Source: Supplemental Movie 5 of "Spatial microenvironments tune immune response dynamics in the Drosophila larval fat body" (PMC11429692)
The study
The authors microinject bacteria into early third-instar Drosophila larvae and use live light sheet and widefield fluorescence microscopy to ask what determines where and how strongly fat body cells make antimicrobial peptides. One possibility they test is that the distribution of bacteria in the hemolymph (the insect's blood) matters.

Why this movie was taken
It is part of the description of how injected bacteria are distributed in the body, in a larva whose heartbeat has not been genetically disrupted. The bacteria are E. coli carrying the red fluorescent protein tdTomato. There is a single panel showing one fluorescence signal in false colour, from black and purple (dim) to yellow-white (bright); not all of the signal need be bacteria. Anterior is to the left. The movie is in real time, with a printed clock running from 0 to 6 s over 201 frames (about 0.03 s apart). Scale bar 250 µm. The time after injection and the larva's exact genotype are not stated for this movie.

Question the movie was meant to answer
Do bacteria in the hemolymph move over a few seconds, and if so where, in which direction and how fast?

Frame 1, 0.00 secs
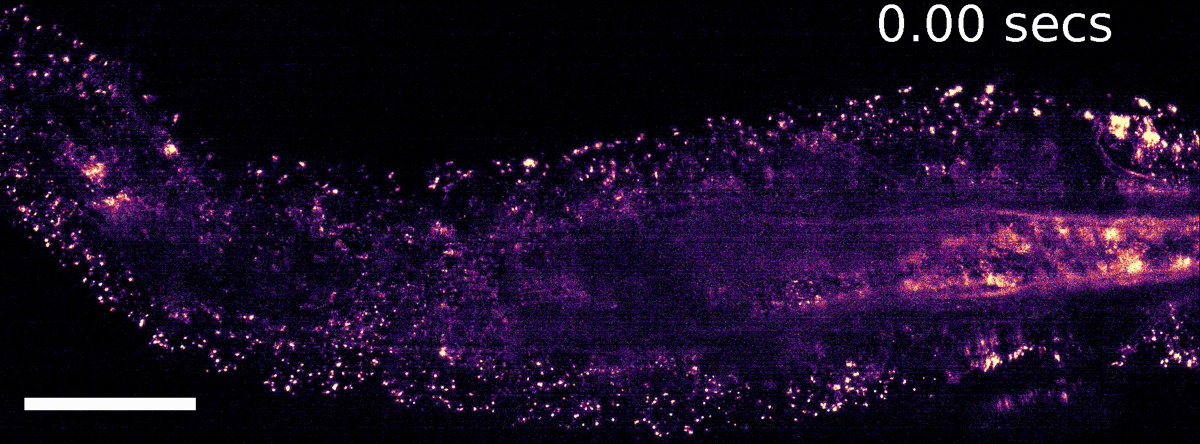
The system is the open circulation of a *Drosophila* larva carrying injected tdTomato-labelled *E. coli*. Hemolymph bathes the fat body, gut and muscles directly. In larvae generally, a dorsal muscular tube moves it: the wide posterior heart draws hemolymph in through valved ostia and pumps it forward through the narrower aorta, from which it returns through the open body cavity (PMC11925464). Bacteria may ride this flow, stick to tissues, or be captured by hemocytes, the phagocytic blood cells. Where they go could determine which fat body cells meet bacterial peptidoglycan and make antimicrobial peptides. Six seconds is far too short for that response, so the movie probes transport alone.

At the start, signal is unevenly distributed. Many compact puncta line the flanks; they could be bacteria held at tissue surfaces, bacteria inside hemocytes, or bacteria drifting in the hemolymph beneath the body wall, and autofluorescence could contribute. In the posterior midline, a region roughly 100 µm wide, bounded by two thin borders, contains a diffuse glow and large clumps. Its position and its narrowing toward the head suggest the heart. Many clumps lie in two facing rows just inside the borders, which fits pericardial nephrocytes, the filtering cells held close beside the larval heart (PMC5936059), better than material loose in the lumen, but autofluorescent gut remains possible. A single frame cannot separate circulating from attached bacteria; rhythmic wall movement and headward travel of fine puncta along the midline would support the heart.

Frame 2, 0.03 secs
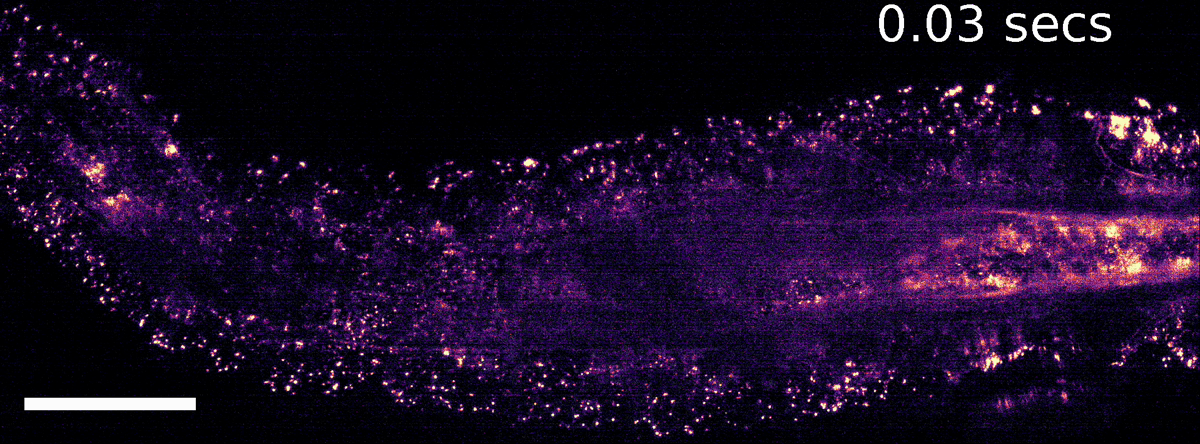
The walls of the presumed heart spring outward in this first step. A facing pair of clumps parts by about 7 µm in 0.03 s, mostly because one partner moves about 6 µm away from the midline, while neither shifts more than about 0.5 µm along the body axis. Large aggregates outside the tube stay put, so the tube itself is widening. This fits a relaxing heart wall carrying attached cells; gut muscle could also do it, and only repetition will tell.

Fine puncta may already be drifting. Along one anterior flank, 19 of 23 puncta that can be followed shift tailward, but by only a micrometre or so on average, close to the limit of a single step. In the midline ahead of the tube the fine grain tends to match best when displaced about 6 µm headward, as hemolymph leaving a heart would move. One interval this short makes both readings provisional. Many peripheral puncta hold still, which fits tissue-bound or hemocyte-held bacteria, though stillness for 0.03 s is weak evidence of attachment.

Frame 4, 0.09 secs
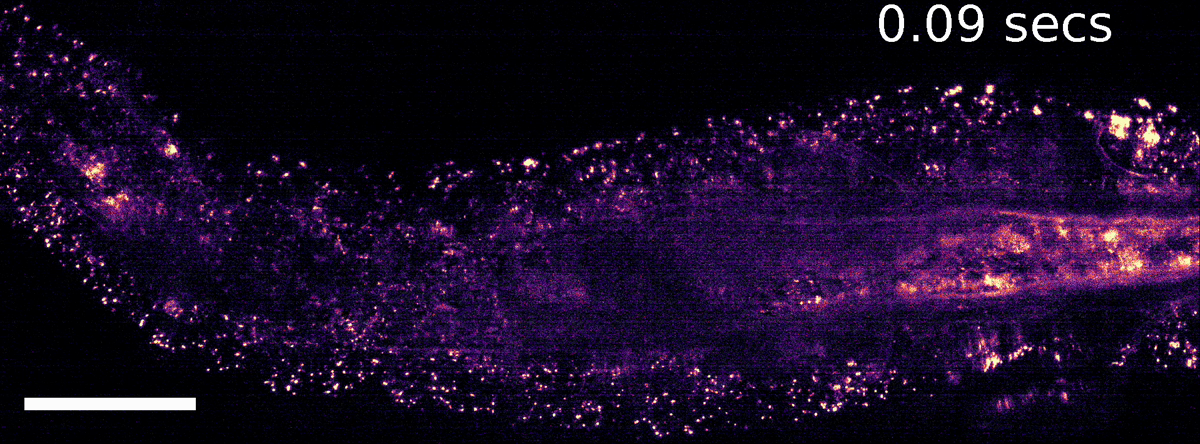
The tube's facing clumps now move inward, which probably marks a heart contraction. One pair closes by about 11 µm, with about 8 µm of that in the last 0.03 s. The tube's thin outer borders shift by little more than a micrometre. Because the large aggregates beside the tube stay put, this is local squeezing rather than whole-body movement. Gut muscle could also do this, though gut peristalsis is usually slower; repetition at a heartbeat rhythm would settle it.

The clumps are not carried along as a stream: an anterior one slips headward by about 3 µm, while the facing pair barely moves along the axis. They keep their shapes and order, as expected if they are held on or near the wall and pulled by muscle. Free material behaves differently. Along one anterior flank, just inside a fringe of stationary puncta, all 26 puncta that can be followed shift tailward, typically by about 3 µm and by up to 10 µm in 0.06 s (median about 50 µm/s). The contrast with their still neighbours points to bacteria, or hemocytes carrying them, drifting in hemolymph outside the heart.

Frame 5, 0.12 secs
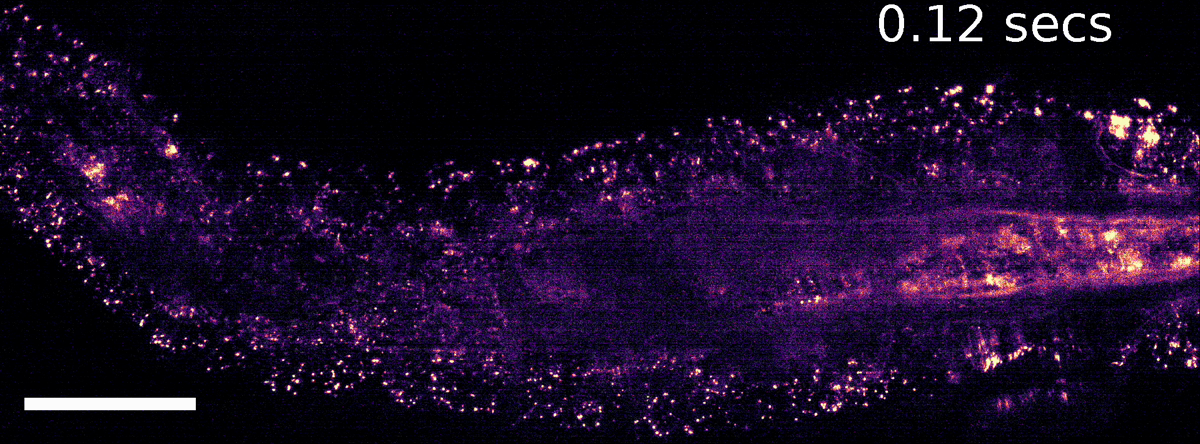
The tube holds its squeeze during this interval. The facing pair changes separation by less than 1 µm and the borders hold still, while an anterior clump begins to ease back tailward by about 2 µm. This fits the turning point of a contraction, but one such step cannot establish a heartbeat. No clump is swept headward; these large bodies behave as anchored material.

Hemolymph outside the tube keeps drifting while the wall pauses. Along the anterior flank, 27 of 28 puncta that can be followed move tailward, by about 3 µm on average (median near 90 µm/s), while puncta at the outermost margin stay within 1–2 µm. A layer sliding past a still layer is what flow along the inside of the body wall would give, whereas a tug on the whole tissue should move both together. Some puncta also brighten or fade, so part of the change is movement through the optical plane. The direction, tailward and outside the midline, is that expected of return flow to the heart.

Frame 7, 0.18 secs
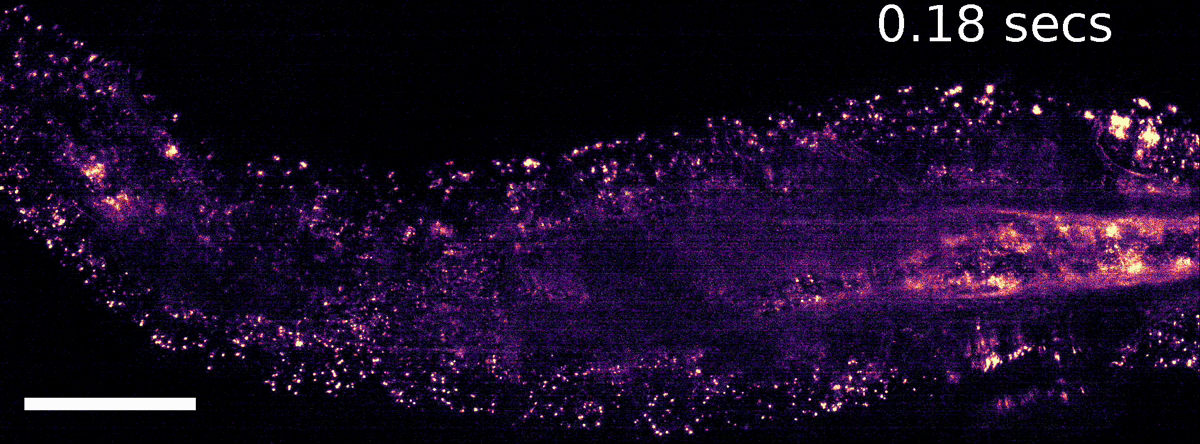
The posterior tube now relaxes, with its clumps springing back outward. The facing pair that closed by about 11 µm earlier reopens by roughly 11–12 µm, about 8 µm of it in the first 0.03 s. A more anterior clump slips 2–3 µm tailward, while the pair itself moves no more than about a micrometre along the axis. This recoil, soon after the squeeze, suggests wall-bound material riding one contraction and release. It strengthens the heart reading over slow gut peristalsis, although rhythm still needs repeated cycles. The thin outer borders barely move, so they may be surrounding tissue or sheath, with the contracting wall lying inside them.

The clumps return close to their earlier separation, so they move back and forth without net transport. Fine material does travel. All 29 puncta that can be followed along the anterior flank move tailward (median about 50 µm/s), and in the midline ahead of the heart the fine grain shifts headward on balance. Opposite directions at the same moment cannot come from the body sliding as a whole; they are what a pumped stream and its return would produce.

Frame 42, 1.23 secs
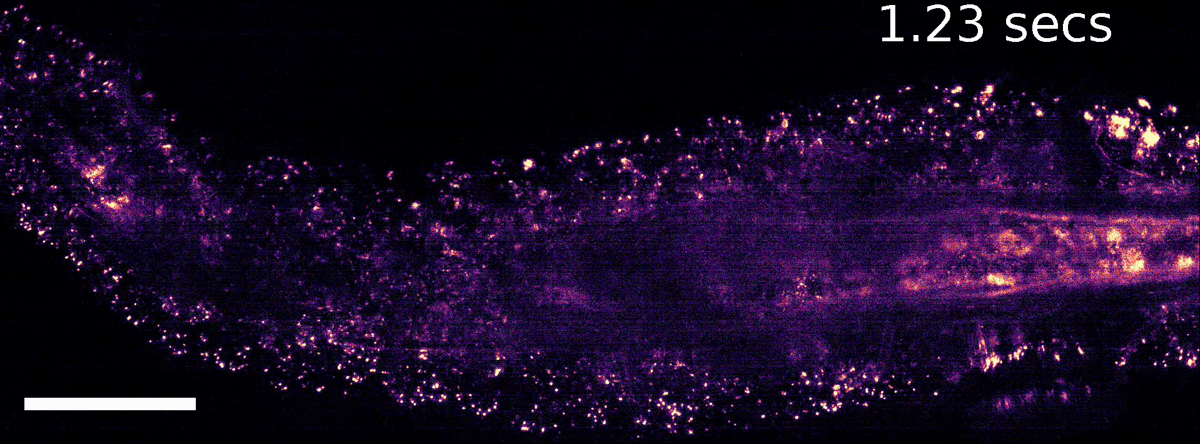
The heart is beating rhythmically and the hemolymph around it is circulating. The facing clumps close at 1.05 s, part by roughly 11 µm by 1.11–1.14 s, close again at 1.17–1.20 s, and are reopening at 1.23 s. One beat takes about 0.14 s, or 7–7.5 per second, far faster than typical gut peristalsis. After a second of this the same clumps sit within a few micrometres of where they were, so they are probably anchored cells beside the heart wall, such as pericardial cells or hemocytes.

Ahead of the heart and in line with it, fine puncta stream headward in a midline band about 50 µm wide, which fits the aorta. They typically advance about 5 µm per 0.03 s (about 150–170 µm/s), with some faster. On both flanks outside this band, puncta travel the other way. Along the better-resolved flank, 143 of 149 followed puncta move tailward at a median of about 75 µm/s, some for 40–65 µm. This is forward pumping and return through the open cavity, seen together. Other puncta, mainly at the outermost margins, stay in place and are probably attached.

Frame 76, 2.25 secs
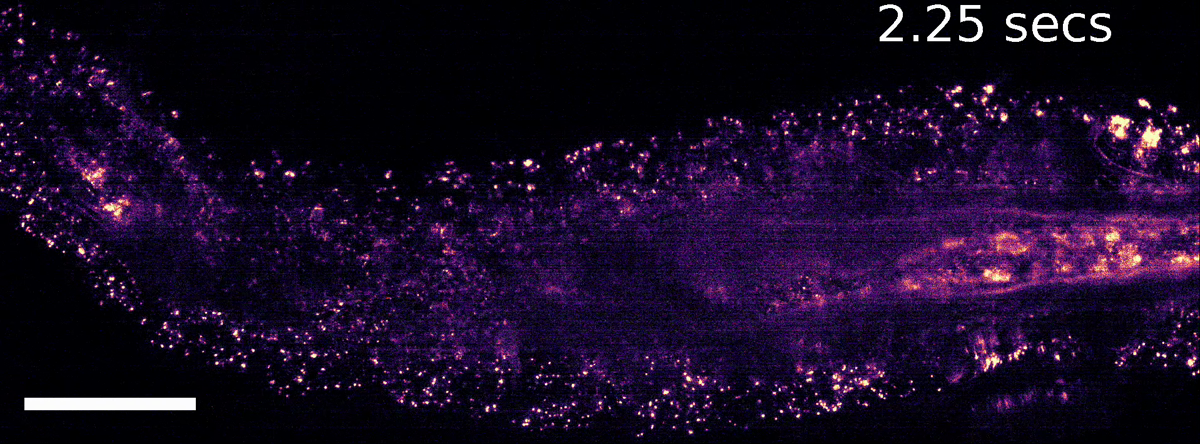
The heart keeps beating while its clumps begin to settle closer to the midline. Seven beats pass from 1.20 to 2.19 s. In the last, the facing clumps open by about 10 µm at 2.07–2.10 s, close by about 16 µm by 2.19 s, and reopen by about 10 µm at 2.25 s. Averaged over a beat, the pair now sits some 8 µm closer than a second earlier, most of that gained since about 1.8 s, and several clumps also lie 2–4 µm farther headward. The heart is probably relaxing less fully or changing depth. The clumps keep their order, which further supports anchoring; a few micrometres per second is far too slow for pumped hemolymph.

Circulation continues through this change. Fine puncta still stream headward in the midline aorta at about 150–170 µm/s, and on one flank 161 of 169 followed puncta move tailward at a median near 80 µm/s, some for 50–75 µm. Puncta that seem to vanish or rearrange in the mid-body are therefore largely bacteria, or hemocytes carrying them, being replaced by others in the stream.

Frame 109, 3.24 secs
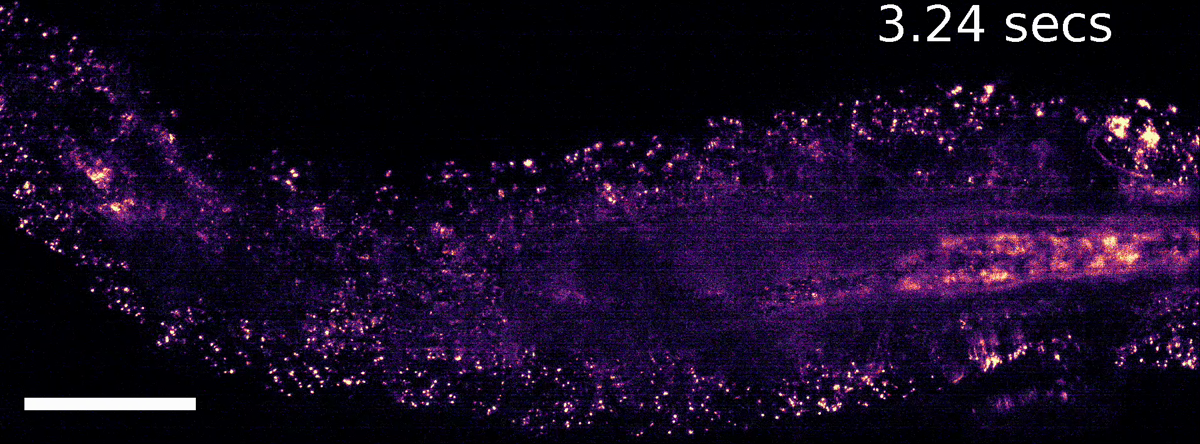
The heart slows and draws in. Its clumps close at 2.52, 2.70, 2.91 and 3.12 s, giving about 5 beats per second. The facing pair's mean separation falls by a further 10 µm or so until about 2.7 s, both partners moving toward the midline, then holds. Each beat now changes the gap by about 7 µm and also shifts the pair 6–8 µm along the axis, tailward on squeezing and headward on release. The outer border and the most posterior clump fade. A sustained partial contraction would explain the narrowing; a shift in depth, sampling a different slice of the tube, could add to it or account for it. The clumps keep their order, so the fading need not mean bacteria were washed away.

Headward streaming in the midline aorta persists at roughly 200 µm/s. The return continues too: 172 of 177 followed puncta along one flank move tailward, at a median near 60 µm/s. It weakens in places, however. Beside the head, and along the opposite mid-body flank, puncta that had moved at 10–40 µm/s now creep at only a few. A smaller pump output could cause this, as could body-wall muscle tightening.

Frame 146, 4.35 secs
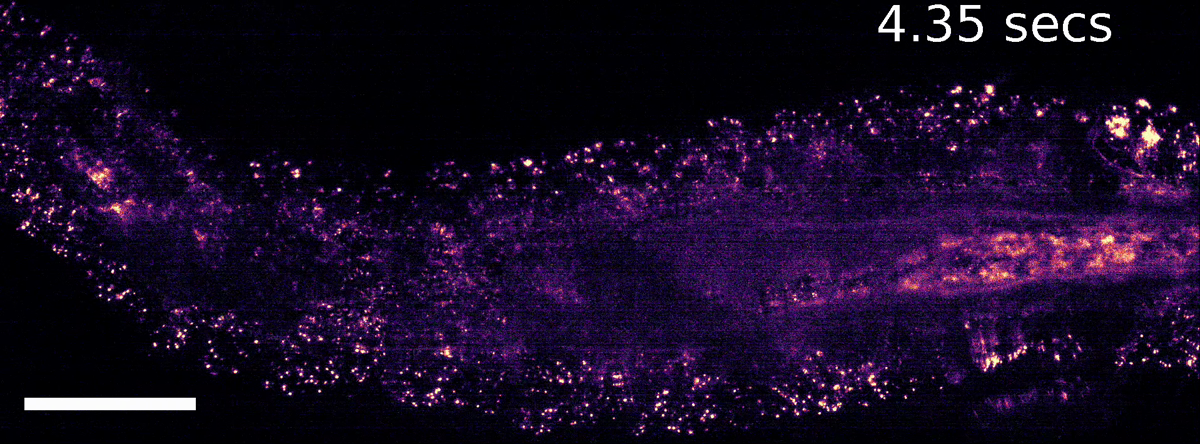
Hemolymph keeps carrying bacteria tailward outside the heart, and one body shows it especially clearly. A bright, compact punctum in the mid-body cavity moves about 28 µm between 4.17 and 4.35 s, at roughly 100–200 µm/s, without reversing during about one heartbeat. It is probably a bacterial aggregate or infected hemocyte; its brightening could mean it is entering the imaged plane. It is no isolated case: along this flank 203 of 213 followed puncta move tailward over the interval, at a median near 60 µm/s, a few for 80–95 µm. Neighbouring margin puncta hold still, so the whole tissue is not being pulled along.

Fine puncta in the midline aorta meanwhile move headward at about 200 µm/s or somewhat more. The two opposing streams are thus visible in the same larva at the same time, and together they would mix bacteria through the body cavity.

The heart beats about five times per second, and its clumps keep their order and their narrower setting. Bacterial signal therefore includes a retained pool at margins and tissue surfaces and a substantial circulating pool.

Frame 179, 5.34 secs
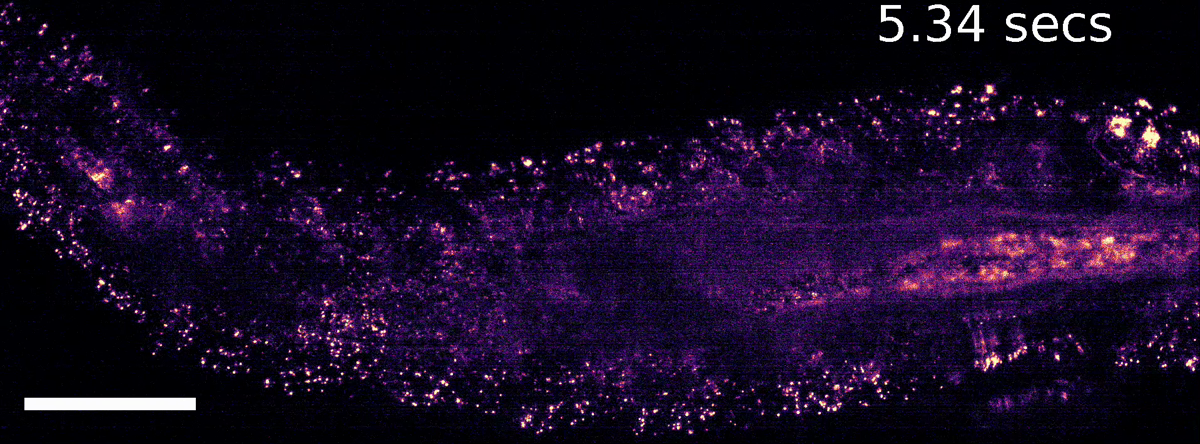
The return flow falters on one flank while the heart keeps pumping. In the mid-body, tailward drift that ran near 60 µm/s at the start of this interval falls to about zero between roughly 4.6 and 5.3 s, with some puncta edging headward. In the anterior cavity a dense patch of puncta builds up as drift there drops from about 50 to about 15 µm/s. From 5.16 to 5.34 s most puncta in it shift only a few micrometres. Fine puncta in the midline aorta still move headward at about 200 µm/s, and the heart still beats about five times per second, so failure of the pump does not explain the local stall. Muscle contraction or shifting organs probably narrowed or diverted the path here. Over the whole interval most travelling puncta on this flank still go tailward.

Two spots farther forward brighten almost in place, as expected if infected tissue moves into the imaged plane. Local tissue shifts and real flow therefore both rearrange the signal. The heart's clumps keep their order while their separation oscillates by about 7 µm, consistent with anchoring.

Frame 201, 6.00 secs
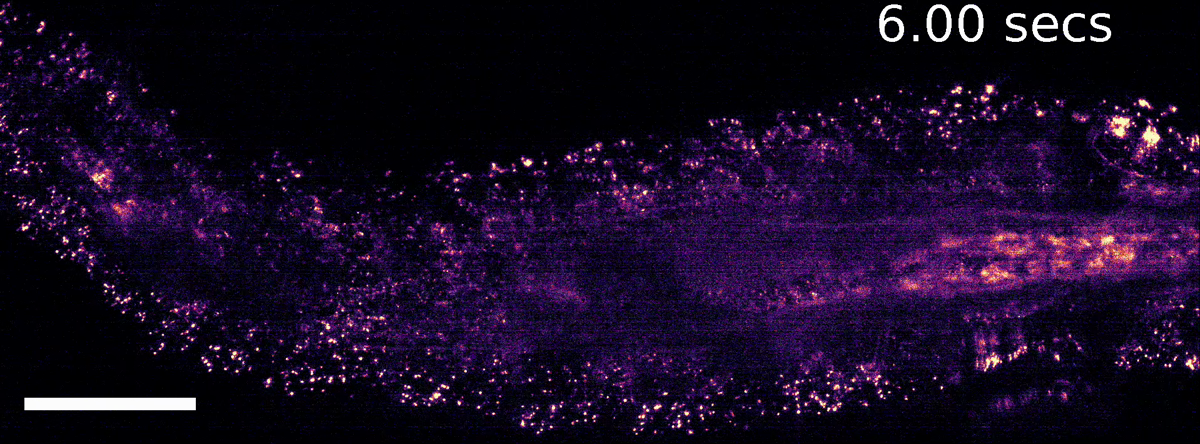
The return flow picks up again, slowly, as the movie ends. From about 5.6 s, puncta along the mid-body flank resume tailward drift at about 30 µm/s, and the dense anterior patch creeps about 5 µm tailward between 5.82 and 6.00 s at a similar pace. Over the interval 81 of 83 followed puncta here move tailward, but at a median near 30 µm/s, less than half the pace in the first two seconds. Slow hemolymph drift is the likelier cause, because outermost margin puncta alongside stay in place, though tissue creep may contribute.

The midline aorta still carries fine puncta headward at about 200 µm/s, so supply to the front of the body continues while this part of the return is sluggish. The heart's clumps keep their order, as expected for cells anchored beside a beating wall.

Two bright spots in the forward body, probably the pair that brightened earlier, have nearly vanished by 5.82 s without travelling. That reversal fits infected tissue moving into and out of the imaged plane. Much of the bright, resolvable signal is retained on a seconds timescale, but a circulating pool persists to the end.

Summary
The larva pumps hemolymph headward through the dorsal vessel and lets it return tailward through the open body cavity, and injected tdTomato *E. coli* visibly ride both legs. The posterior midline tube beats throughout, about 7 times per second until roughly 2 s and about 5 per second from 2.6 s. Between about 1.8 and 2.7 s its facing clumps also draw together, ending about 25 µm closer than at the start and up to 10 µm farther headward. This could be a sustained partial contraction, a change in depth, or both. The clumps move back and forth with each beat and are not carried away. Fine puncta ahead of the heart stream headward in a band about 50 µm wide, probably the aorta. Puncta along both flanks drift tailward, more slowly late in the movie. Nearly half of the puncta followed for a second or more stay within 8 µm, as expected of attached or cell-held bacteria.

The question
Yes: bacteria move within seconds, in two opposed directions. In the midline ahead of the heart they go headward, typically at 150–250 µm/s. After the heart slows, this stream pulses with it, from about 150 µm/s when the heart is widest to about 350 µm/s late in each squeeze; some material approaches 1 mm/s. Outside the vessel, over 90% of the puncta that travel along the best-resolved flank go tailward. Their median is about 75 µm/s before 2.3 s and about 30 µm/s after 5.3 s, some reaching 150–200 µm/s. Opposite motion at the same moment, beside stationary puncta, rules out whole-body sliding. Dye measurements in other larvae give about 5 mm/s in the aorta (PMC11925464), too fast to follow here, so my headward speeds may describe only the slower material. Inside the wide posterior heart the headward bias is weak and mixed with wall motion, so transport through that chamber is inferred from the stream ahead of it. In the companion larva without a heartbeat, directions are patchy and no comparable continuous headward midline stream appears.

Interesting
1. The heart slows by about a third as its clumps draw inward. Changed stretch, body-wall muscle activity or neural input could alter the pacemaker. I am confident of the slowing, but not of its cause. Longer recordings with heart and muscle calcium reporters, with and without nerve input, would test this.

2. Headward flow continues to the end, yet the return drift weakens and locally stalls (mid-body flank, about 4.6–5.3 s). Muscle tone or organ position may gate the return routes, which would vary which fat body cells meet bacteria. The slowing is measured on visible puncta only; flow could have moved out of the imaged plane. Volumetric imaging with tracer beads and a muscle reporter would test it.

3. Bright clumps beside the heart ride each beat without being swept away. They lie in two rows, like the paired cells flanking the heart in the companion larva, so pericardial nephrocytes are likely. Whether they hold bacteria or fluoresce by themselves is open; in mosquitoes, hemocytes and pericardial cells flank the heart and the hemocytes sequester bacteria there (PMC3510235). Nephrocyte and hemocyte markers, plus uninjected larvae, would distinguish these.

